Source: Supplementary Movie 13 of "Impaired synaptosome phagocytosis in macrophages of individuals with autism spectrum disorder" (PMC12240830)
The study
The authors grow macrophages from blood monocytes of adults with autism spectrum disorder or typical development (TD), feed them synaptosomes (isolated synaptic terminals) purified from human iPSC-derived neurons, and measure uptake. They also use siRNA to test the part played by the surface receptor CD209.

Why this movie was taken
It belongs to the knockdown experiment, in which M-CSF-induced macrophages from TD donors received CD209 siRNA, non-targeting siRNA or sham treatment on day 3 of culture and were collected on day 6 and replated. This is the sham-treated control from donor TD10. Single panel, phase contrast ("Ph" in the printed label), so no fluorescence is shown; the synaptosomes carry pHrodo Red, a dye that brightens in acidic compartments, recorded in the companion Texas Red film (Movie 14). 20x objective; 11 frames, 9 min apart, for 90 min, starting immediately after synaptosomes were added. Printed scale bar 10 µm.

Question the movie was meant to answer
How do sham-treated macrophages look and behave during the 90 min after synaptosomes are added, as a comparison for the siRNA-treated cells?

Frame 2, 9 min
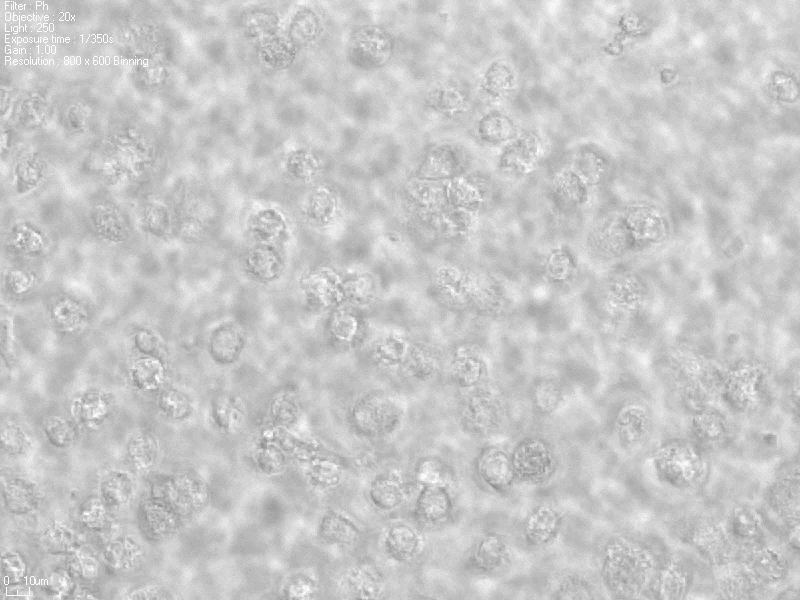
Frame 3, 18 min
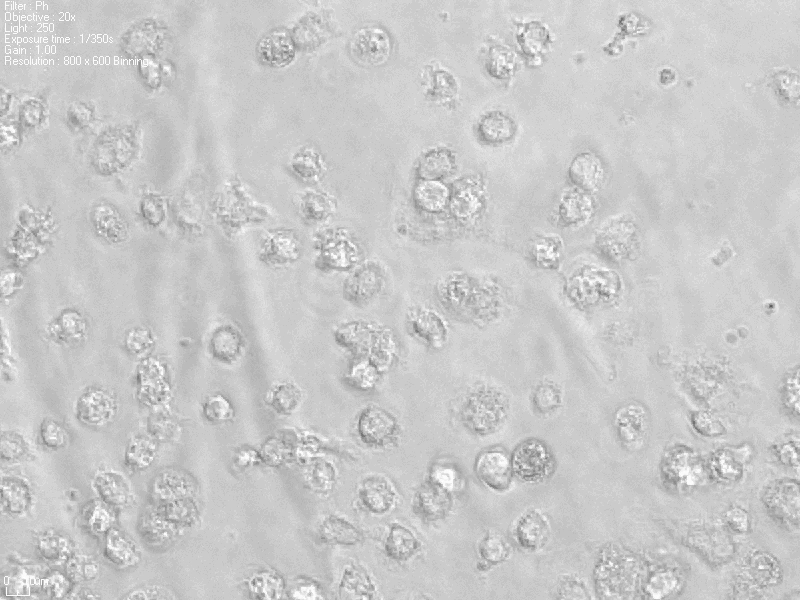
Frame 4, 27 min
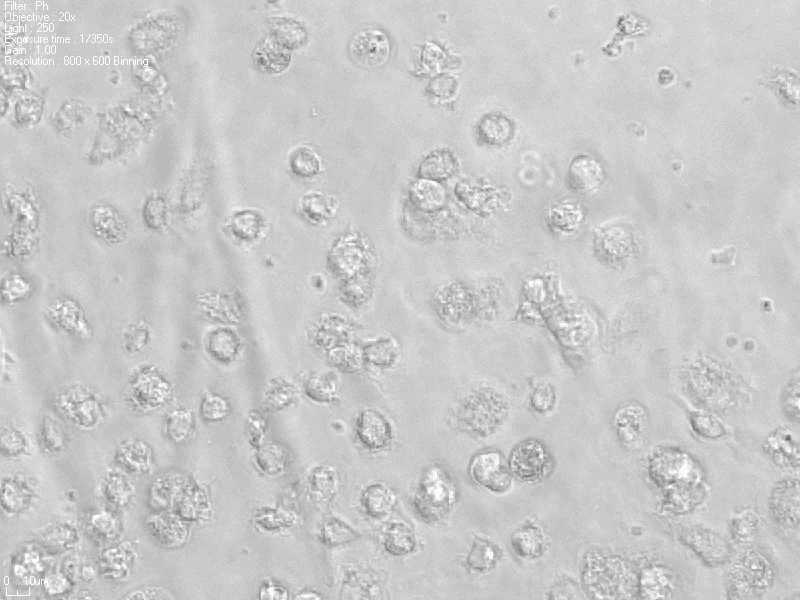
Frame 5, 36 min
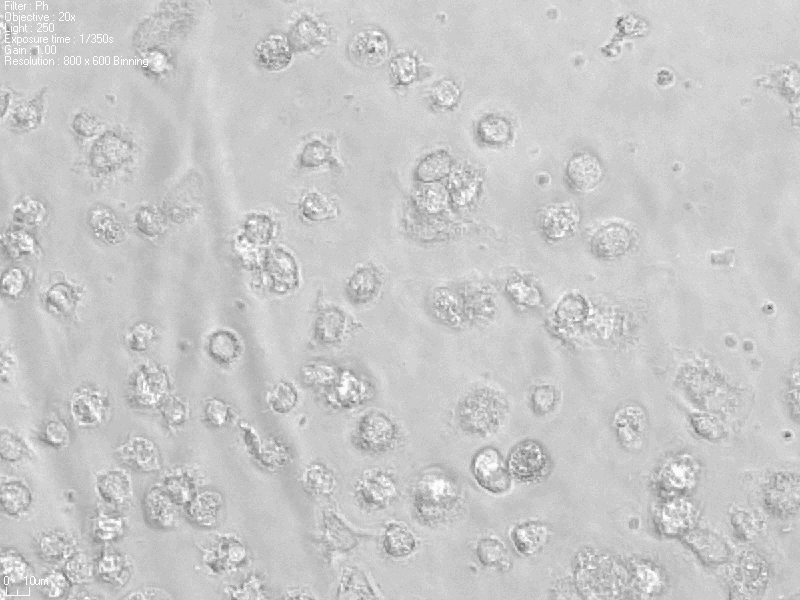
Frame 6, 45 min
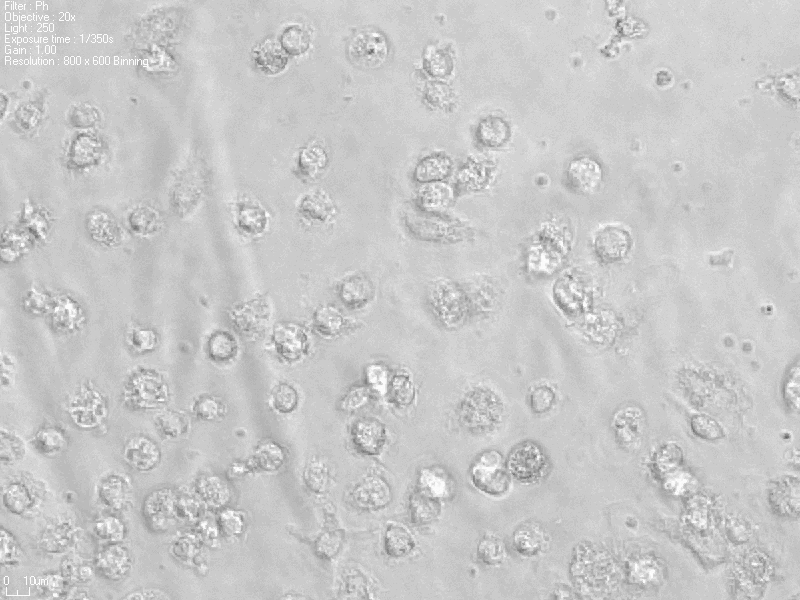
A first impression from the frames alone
Sham macrophages keep relocating while CD209-siRNA cells hold their places: a possible CD209 link to motility or adhesion as well as uptake. In this sham film most macrophages change place between frames. The counts recorded in the notes give 28% found in place between 18 and 45 min here, 37% in the non-targeting film and 76% in the CD209-siRNA film. CD209 is known as a C-type lectin that also binds cell-adhesion glycoproteins, so losing it could change contacts between cells. A static population would also meet fewer settled synaptosomes, so lower uptake after knockdown might partly reflect less searching and not only less binding. The causal link is inference: one field per arm, with density, attachment, viability and temperature uncontrolled.

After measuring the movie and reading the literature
Macrophages move less in one knockdown film
In the single film shown per treatment, 41 of 59 objects stayed in place after CD209 siRNA, against 30 of 70 and 17 of 49 in the two controls, but an untreated donor's film (52 of 78) is about as still by the same measure, so a role for CD209 in movement is untested.

What could not be tested comes first. One field per treatment is published, from one donor (TD10). There is no replicate field, viability dye or second siRNA, and the red films of the two controls were not opened. The cause of any difference is therefore open.

The contrast the first reader saw is in the pixels. Between 18 and 45 min, 30 of 70 objects stayed in place in the sham film, 17 of 49 with non-targeting siRNA and 41 of 59 with CD209 siRNA. A separate centroid measure gives 35%, 41% and 82% after 27 min, with chance at most 3%. Drift and density do not produce this.

A wider comparison weakens the CD209 reading. In an untreated donor, TD19, 52 of 78 objects stayed in place, the same as after CD209 siRNA; in ASD21, 27 of 50 did. By centroids these two films are less still (45% and 49%), so the measures disagree about how unusual the knockdown field is. Part of its stillness lies within what untreated cultures show.

The knockdown field does contain many cells whose internal texture hardly changes: 53% of cell observations, against 15% in sham, 6% in non-targeting and 29-32% in the untreated donors. In the red companion film, objects that stay put tend to carry less pHrodo signal (correlation -0.60, 61 objects). On 35 cleaner segments, 1 of 15 frozen cells and 6 of 20 others are clearly bright. But this is no clean split: 14 of those 20 others are also dim, and at least 15 of 49 in-place objects carry some signal. Ingestion also alters phase texture, which could create part of the correlation. Bright cells move, though modestly, so slowing of live cells is not excluded.

The leading explanation, an inference, is field or dish variation in the share of inactive cells; the different background of this film hints at another dish or position. Against it, non-targeting siRNA with the same reagent left cells mobile. A direct CD209 effect remains possible but unlikely on this evidence (about 13-15%).

The paper reports only lower uptake after knockdown in three donors, averaging all macrophages (Fig 3); motility is not measured in the passages and figures read. Coupling of macrophage motility and phagocytosis is known for another gene, and the same siRNA pool left Mtb uptake unchanged elsewhere. Scoring motility and uptake cell by cell in all four fields of all three donors, with a viability dye and a second siRNA, would decide it.

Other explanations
(a) CD209 loss itself lowers motility or changes adhesion: about 15%. For: right direction against both same-donor controls. Against: one field; partial knockdown (Fig 3B); TD19 without knockdown is equally still by one measure; ASD M-CSF cells express less CD209 as a group, yet ASD21 is not more static than TD19 by template correlation (individual CD209 values unknown). (b) Off-target or fitness effect of this one siRNA pool: about 12%; no second siRNA. (c) Temperature, gas or timing of that compartment: about 12%; the background difference fits, but red signal climbs to saturation (field maximum 93 to 255), against a strongly chilled field. (d) Ingestion itself stimulates movement or changes phase texture and lowers the in-place score: about 10% as the main cause; it probably contributes to the within-film correlation. (e) Image artefact (drift, focus, contrast, density): about 5%; the centroid chance level is <=3%, and the sparser non-targeting field is mobile, but contrast differs between films and affects template scores.

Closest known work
Nearest opened: PMC12240830 (source): CD209 siRNA lowers uptake; motility not measured. PMC6006465 (opened): same HiPerFect and DC-SIGN SMARTpool in human macrophages; Mtb binding and uptake unchanged (n=4 donors); no motility result in passages read. What is left as new: only an untested single-field association of CD209 siRNA with low motility. PMC6983378 (opened): Bmal1 loss raises macrophage motility and phagocytosis together through RhoA; the coupling of the two is therefore known. PMC3988888 (opened): reagent toxicity varies; HiPerFect without significant death in bovine cells, evidence against simple reagent toxicity. PMC12181914 (opened): DC-SIGN macrophages and cancer-cell migration. PMC3485365 (opened): LSP1/WASp in dendritic-cell migration; DC-SIGN only as marker in passages read. Abstract only, not opened: PMC6182159 (siRNA fitness effects), PMC5240552 (DC-SIGN/LARG/LSP1 complex).

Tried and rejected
Drift and density as main cause: rejected. First detector marked noise and debris; replaced by stricter detection and segmentation with shifted-field control. 'All siRNA cells are dead': rejected, since bright pHrodo cells ruffle and shift in Movies 9/10. 'Still cells barely eat' as a clean two-class split: withdrawn, because 14 of 20 unfrozen segments are also dim and at least 15 of 49 in-place objects exceed 12 units. 'The siRNA field is the most static of all by every measure': withdrawn, TD19 equals it by template correlation. 'Less searching causes less uptake': could not be tested, encounters not counted.

